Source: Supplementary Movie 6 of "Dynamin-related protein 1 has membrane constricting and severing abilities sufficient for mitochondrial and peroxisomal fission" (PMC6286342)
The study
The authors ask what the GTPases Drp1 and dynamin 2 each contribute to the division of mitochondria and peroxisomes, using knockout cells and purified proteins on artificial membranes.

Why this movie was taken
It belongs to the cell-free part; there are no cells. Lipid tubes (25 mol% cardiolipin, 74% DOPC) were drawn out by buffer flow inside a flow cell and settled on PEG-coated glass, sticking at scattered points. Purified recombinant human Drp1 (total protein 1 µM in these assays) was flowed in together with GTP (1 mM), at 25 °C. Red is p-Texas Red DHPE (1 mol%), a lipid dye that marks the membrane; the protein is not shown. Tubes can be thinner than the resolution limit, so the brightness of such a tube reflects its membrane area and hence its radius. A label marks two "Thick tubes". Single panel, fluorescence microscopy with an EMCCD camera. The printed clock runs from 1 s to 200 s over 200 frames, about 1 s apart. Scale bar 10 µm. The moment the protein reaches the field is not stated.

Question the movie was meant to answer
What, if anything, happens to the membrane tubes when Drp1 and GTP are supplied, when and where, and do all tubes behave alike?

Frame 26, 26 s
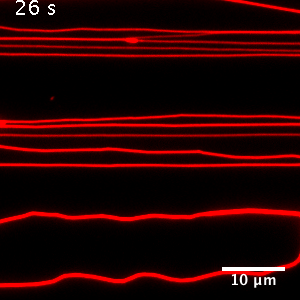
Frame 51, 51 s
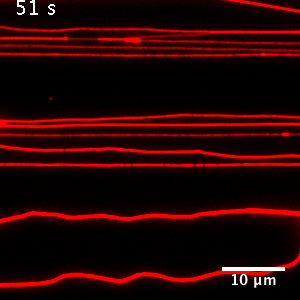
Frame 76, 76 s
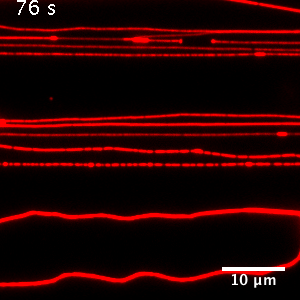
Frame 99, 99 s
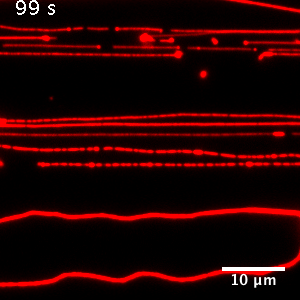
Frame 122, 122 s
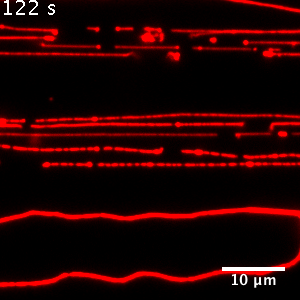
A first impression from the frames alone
Early beads on the faintest tubes disappear, leaving an even tube before most of it is cut. Seen: the faint, even tube is dotted at about 46-57 s but looks more even from about 63 s, while its single bulge grows. The faint upper tubes also go from dotted to more even. Brighter tubes go the other way and become more beaded over the same period. Inference: short coats on narrow tubes may grow and merge into nearly continuous coverage, driving displaced lipid into one bulge. An even signal would then mean 'fully coated', not 'untouched', and could explain why long stretches last until about 187 s if cuts favour coat edges. Alternatives are coat disassembly, or beads that shrink below the resolution and noise limit.

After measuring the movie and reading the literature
Beads on two faint tubes do not disappear
On the two faintest membrane tubes followed in this movie, the small dots that form under Drp1 and GTP keep changing places, but the overall dottedness does not go away before the tubes are cut, so there is no sign of an even, fully coated phase.

What cannot be tested comes first: the protein is not shown and this field has no radius calibration, so coat coverage is out of reach. What can be tested is the observation itself, that dots on the faintest tubes vanish from about 63 s.

I followed the integrated cross-section of each tube and separated reproducible pattern from camera noise. The dots are real: on the central faint tube, pattern contrast rises from about 0.01 before 26 s to 0.083 at 51-56 s, with successive frames correlated at 0.6-0.7. They do not go away as a population. Across two faint tubes cut into nine stretches, eight of nine keep or gain amplitude at 63-74 s relative to 46-57 s, though some intervals are wide. One falls to 0.74 and recovers by 75-86 s. The whole central tube stands at 1.20 (95% interval 1.03-1.41); a synthetic 60% loss would have read 0.42.

Individual dots, however, do disappear. Of eight dips at 52-57 s, only one is found at 63-68 s, about what chance gives, and two at 81-86 s, yet seven to twelve are present throughout. So a still at 63 s can lack the dots of the still at 57 s without the tube having become even. This, with the stronger beading of the brighter tube (four of four stretches gain), plausibly explains the impression; that explanation is inference. Slight defocus was my first suspect, but simulated blur costs only about 7-8% of contrast.

Some measurements point the other way. Mean brightness settles about 7-9% low while the bulge grows by a comparable amount, so lipid is probably redistributed; but most dimming is over by 43 s and a stray speck fades about 10%. Contrast dips to 0.074 at 87-92 s. One stretch beside the bulge dims and looks smoother in the last seconds before its cut, a single weak case.

Of four other movies opened, two are testable, and neither shows beads giving way to an even tube. Movie 7 becomes steadily more dotted; movie 8 relaxes partly after GTP but stays beaded.

The source paper shows this field in Fig. 6a, and reports decline-and-recovery cycles on wide tubes in Fig. 7b and possible long clusters with GMP-PNP. Vps1 shows uniform coats and thinning-relaxation cycles in the same assay. The finding as stated is not real; what remains, turnover of small dots on two thin tubes, is ordinary.

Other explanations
1. Coats merge into nearly continuous coverage (first reader). Needs: loss of pattern, a lower uniform radius, labelled Drp1. Loss of pattern came out against it in 8 of 9 stretches at 63-74 s; the other two cannot be run. For: brightness settles about 7-9% low without clear return, and the summed deficit (about 5,400-8,000) is of the same order as the bulge gain (at least 9,800); the bulge end dims 15%; the paper allows that a uniform GMP-PNP coat is one long cluster. Against: dimming is mostly over by 43 s, before the claimed smoothing, and an off-tube speck also fades about 10%, so bleaching or focus may account for much of it. Likelihood 0.07.
2. Global coat disassembly. Needs pattern loss and brightness recovery; neither seen. Site-by-site turnover is compatible. 0.03.
3. Dots are noise. Against: odd/even-frame covariance and correlation 0.6-0.7 versus about 0 before onset. Below 0.01.
4. Beads shrink below resolution. Against: power at 4-12 px periods persists. 0.04.

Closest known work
PMC6286342 (source, opened): nearest. Same assay and field; reports discrete constrictions, decline-recovery cycles on wide tubes, edge-biased cuts and the long-cluster idea. Differs: contrast and turnover on the thinnest tubes are not quantified.
PMC13534707 (Vps1, opened in part): nearest outside the source. Uniform coats on some tubules with GppNHp, foci favoured above about 15 nm radius; tubules below about 30 nm uniformly constricted to about 20 nm; thinning-relaxation cycles with GTP. Differs: another protein, and uniform coats with a non-hydrolysable nucleotide.
PMC11920102 (Drp1 and diacylglycerol, opened in part): GTP added to Drp1 scaffolds, constriction then fission; no bead-to-even change in passages read.
PMC5780043 (dynamin-amphiphysin, opened in part): helices regroup into clusters on GTP hydrolysis, the reverse of merging.
PMC6281616, PMC7479153, PMC5478127: abstracts only.
Left as new: only a measurement of site turnover on two thin tubes, an ordinary extension.

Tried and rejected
My own first explanation, that defocus hid the beads: simulated blur removes only about 7-8% of contrast, so it is demoted to minor. Faster turnover on faint tubes: correlation at 12 s lag is 0.40 for the central faint tube and 0.31-0.61 for others, no clean ordering with brightness, so not claimed. The first measurement of movies 7 and 8 gave negative means because labels and scale bar were included; redone along the ridge. The y=120-165 tubes saturate and are used for direction only. Upper-tube stretches that were cut or overlap neighbours were excluded; a third thin upper tube (right of the upper bulge) was not measured because it is cut by 69 s. No exactly repeated frames.

